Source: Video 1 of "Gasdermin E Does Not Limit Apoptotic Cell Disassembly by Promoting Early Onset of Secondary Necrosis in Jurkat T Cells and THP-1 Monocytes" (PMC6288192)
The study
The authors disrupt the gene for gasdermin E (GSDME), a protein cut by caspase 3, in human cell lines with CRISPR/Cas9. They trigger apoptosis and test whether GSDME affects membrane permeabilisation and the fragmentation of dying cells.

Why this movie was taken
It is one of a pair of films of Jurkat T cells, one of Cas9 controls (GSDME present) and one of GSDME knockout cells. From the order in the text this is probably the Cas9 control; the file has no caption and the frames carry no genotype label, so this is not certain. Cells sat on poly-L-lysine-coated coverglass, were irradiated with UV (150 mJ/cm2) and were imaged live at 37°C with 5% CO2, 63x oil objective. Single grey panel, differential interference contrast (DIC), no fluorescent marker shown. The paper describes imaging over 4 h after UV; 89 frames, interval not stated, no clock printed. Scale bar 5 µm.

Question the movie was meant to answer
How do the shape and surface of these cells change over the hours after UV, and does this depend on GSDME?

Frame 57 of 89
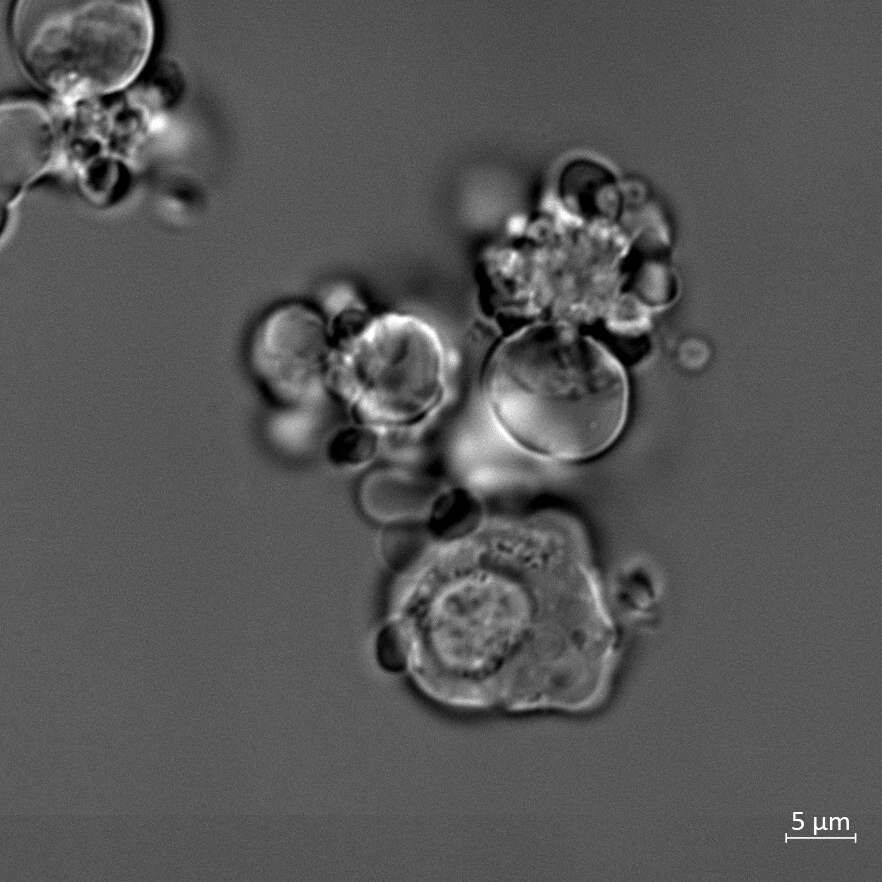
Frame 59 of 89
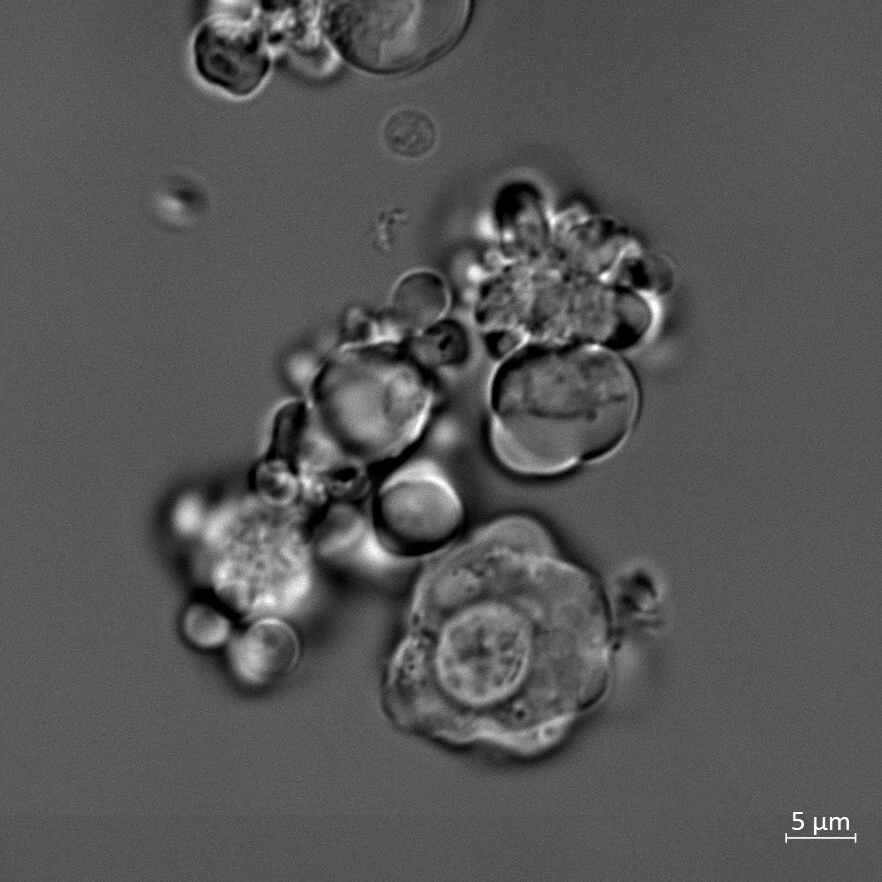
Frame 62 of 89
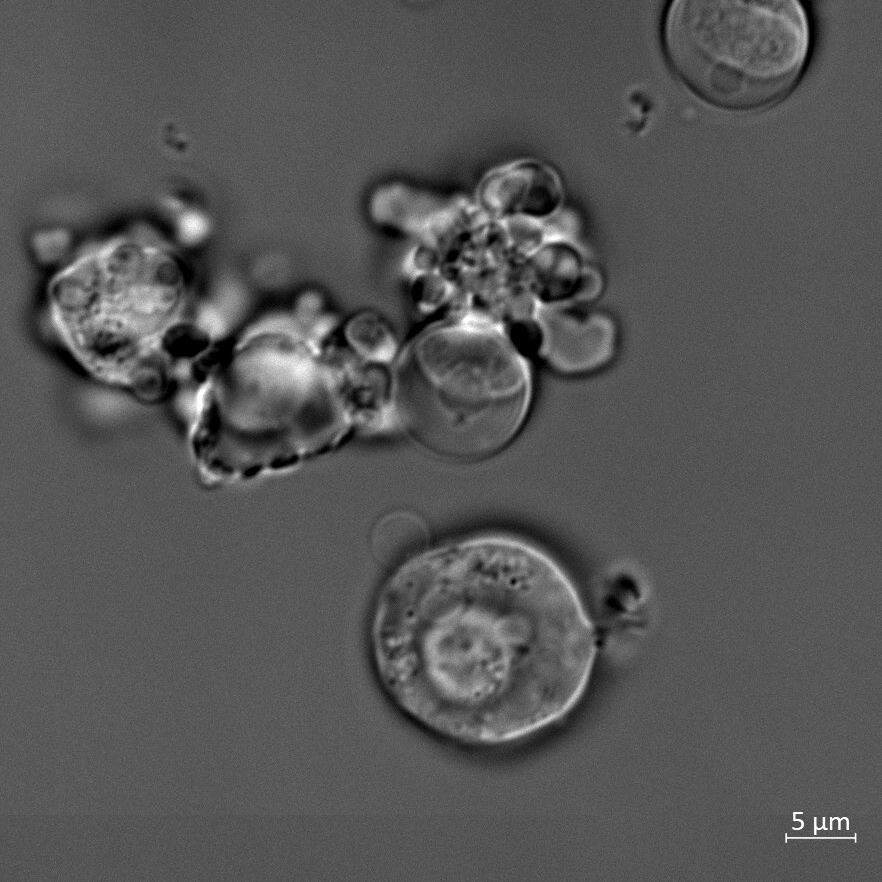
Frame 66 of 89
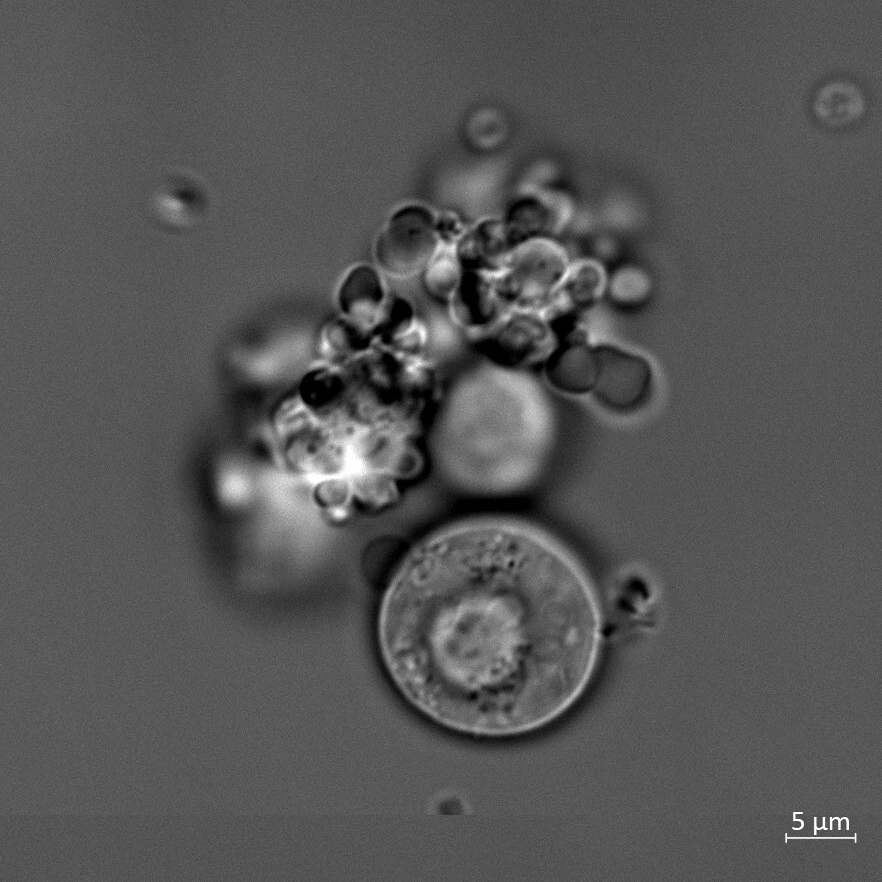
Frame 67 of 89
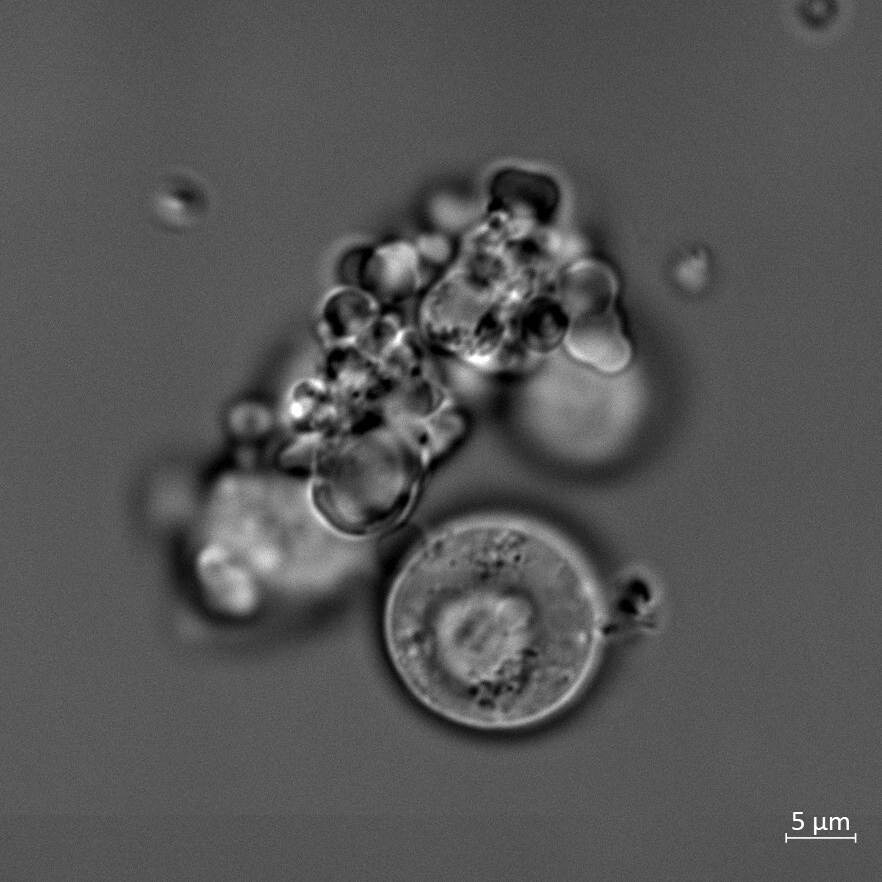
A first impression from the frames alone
The same nested, organelle-sorted layout recurs in separate cells. Seen: a clear balloon with a bounded granular or lens-shaped inner domain appears in the most active cell (58-68) and in a passing cell (61-63). The upper cell has a clear lobe with a sharp inner sphere (70-89). That sphere stays about 6.5 µm wide with a few small dots, while organelles form an opposite cap, an arrangement resembling the cell's living layout of nucleus on one side and organelles on the other. Inference: this may be a regular late stage, with either an old cortex acting as a sieve or a surviving nucleus-organelle polarity. The upper cell's dotted sphere could be a shrunken nucleus rather than a bleb, which would mean not all nuclei here fragment.

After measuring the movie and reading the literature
Nested clear spheres in some dying T cells
Some UV-killed T cells end up holding a clear sac with a sharply edged smooth or lens-shaped body inside it, in this film and in its companion; the body may be what is left of the nucleus, but nothing was stained to show that.

What could not be tested comes first. There is no DNA, lamin, actin or membrane label and no z-stack, and the attempt to follow a living nucleus into the later sphere failed because of focus and overlap. What the inner bodies are is therefore open.

What is seen: nested sharp contours are present in all three structures the first reader named. They are two of the four cells resident in Video 1, plus one passing cell. The organelle-sorted half of the claim holds for one of the three. In the pair's upper cell fine texture is five to eight times lower in the sphere than in the opposite organelle cap, in all five frames measured. The sphere measures 5.5-6.2 µm in the six fits that look good; all fifteen span 5.1-7.0. The circle test does not separate it from the round blebs around it, so its presence rests on the eye and on its persistence over frames 71-89.

In Video 2 at least three of about nine or ten late cells show a large clear sphere with a lens or disc on its wall and organelles outside it. Most do not, and several hold many small smooth spheres. The layout recurs, but it is not the regular late stage the reader suggested.

One Video 2 cell gives a clue. Its inner body is a disc with a central dot at frame 55 and an edge-on lens by 69-70, inside a thin sphere that remains. The Video 1 balloon also goes from disc to lens. A cap of condensed chromatin on the wall of a dying nucleus would look like this, and is ordinary apoptosis; I give it about 50%. Against it, the widths do not match: 5.7 against 6.6 µm in Video 2, and about 6-6.5 against 8.6 µm in the balloon, by hand. The body may spread, or these may be different bodies. The granular domain of the balloon and the smooth dotted sphere need not be the same thing.

Merged blebs are the main rival: one Video 2 cell absorbs side lobes that stay as inner spheres. A cortical sieve fits only frames 57-60.

The paper does not discuss this, though Figure 1H stills show inner circles in knockout cells. The nearest paper opened shows nuclear material inside large blebs in other, mostly non-dying cells; another shows uneven DNA and mitochondria among apoptotic bodies of these same cells. What remains is an unlabelled live example of a known kind of change, worth a nuclear stain.

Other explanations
Merged or nested blebs and vacuoles (30%). For: in Video 2 the left cell absorbs two side lobes with inner spheres, which stay as smooth spheres, frames 30-44; most late cells there hold multiple spheres. Against: a cap with a central dot on a sphere wall is not an obvious outcome of bleb merging.
Old cortex acting as a sieve (12%). For: straight edge at the neck of a clear lobe, frames 57-60. Against: it rounds into a ball by 64-68, and does not explain the dotted sphere or lens. No actin label, so untested.
Overlapping lobes at different heights (8%). For: focus shifts and crowding, above all in 69-73. Against: both contours sharp together and persistent in 75-89. No z-stack.
A mixture of identities across cells is possible and would meet the first reader's own refutation condition.

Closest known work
Nearest: PMC3206950 (opened in passages). Same: nuclear material lying inside a large cytoplasmic bleb, followed live. Differs: COLO 320 and HeLa, small lamin-negative micronuclei on a chromatin stalk, mostly not apoptotic, labelled. PMC5663759 (opened in passages): same Jurkat line, UV dose and laboratory; DNA and mitochondria go to some but not all apoptotic bodies. Differs: separate bodies, not a nested layout inside one cell. PMC8508646 (opened): review of nuclear bubbles, lamin cleavage and actomyosin-driven nuclear fragmentation; the passages read do not describe a clear sac with a cap. PMC3972681 (opened in passages): organelles relocate in apoptosis, general. PMC4490561 (abstract only): beaded protrusions exclude nuclear contents. What is left as new: only the unlabelled live picture of a disc or lens on the wall of a clear sphere in some late UV-killed Jurkat cells.

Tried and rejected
Ellipse fitting gave no output; circle fits replaced it. Circle coverage as a detection test was dropped: the null 95th percentile (0.82) is as high as many real fits. Tracking the nucleus of the upper cell through 43-70 failed. The balloon's link across 69-75 rests on position. The claim that one object type explains all cases was narrowed, because sizes of disc and lens do not match well and textures differ. The claim that the layout does not need GSDME was dropped as a test from the films, since they carry no genotype label; only the knockout-labelled stills in Figure 1H bear on it. Ten searches found no exact match; older paywalled ultrastructure papers were out of reach.

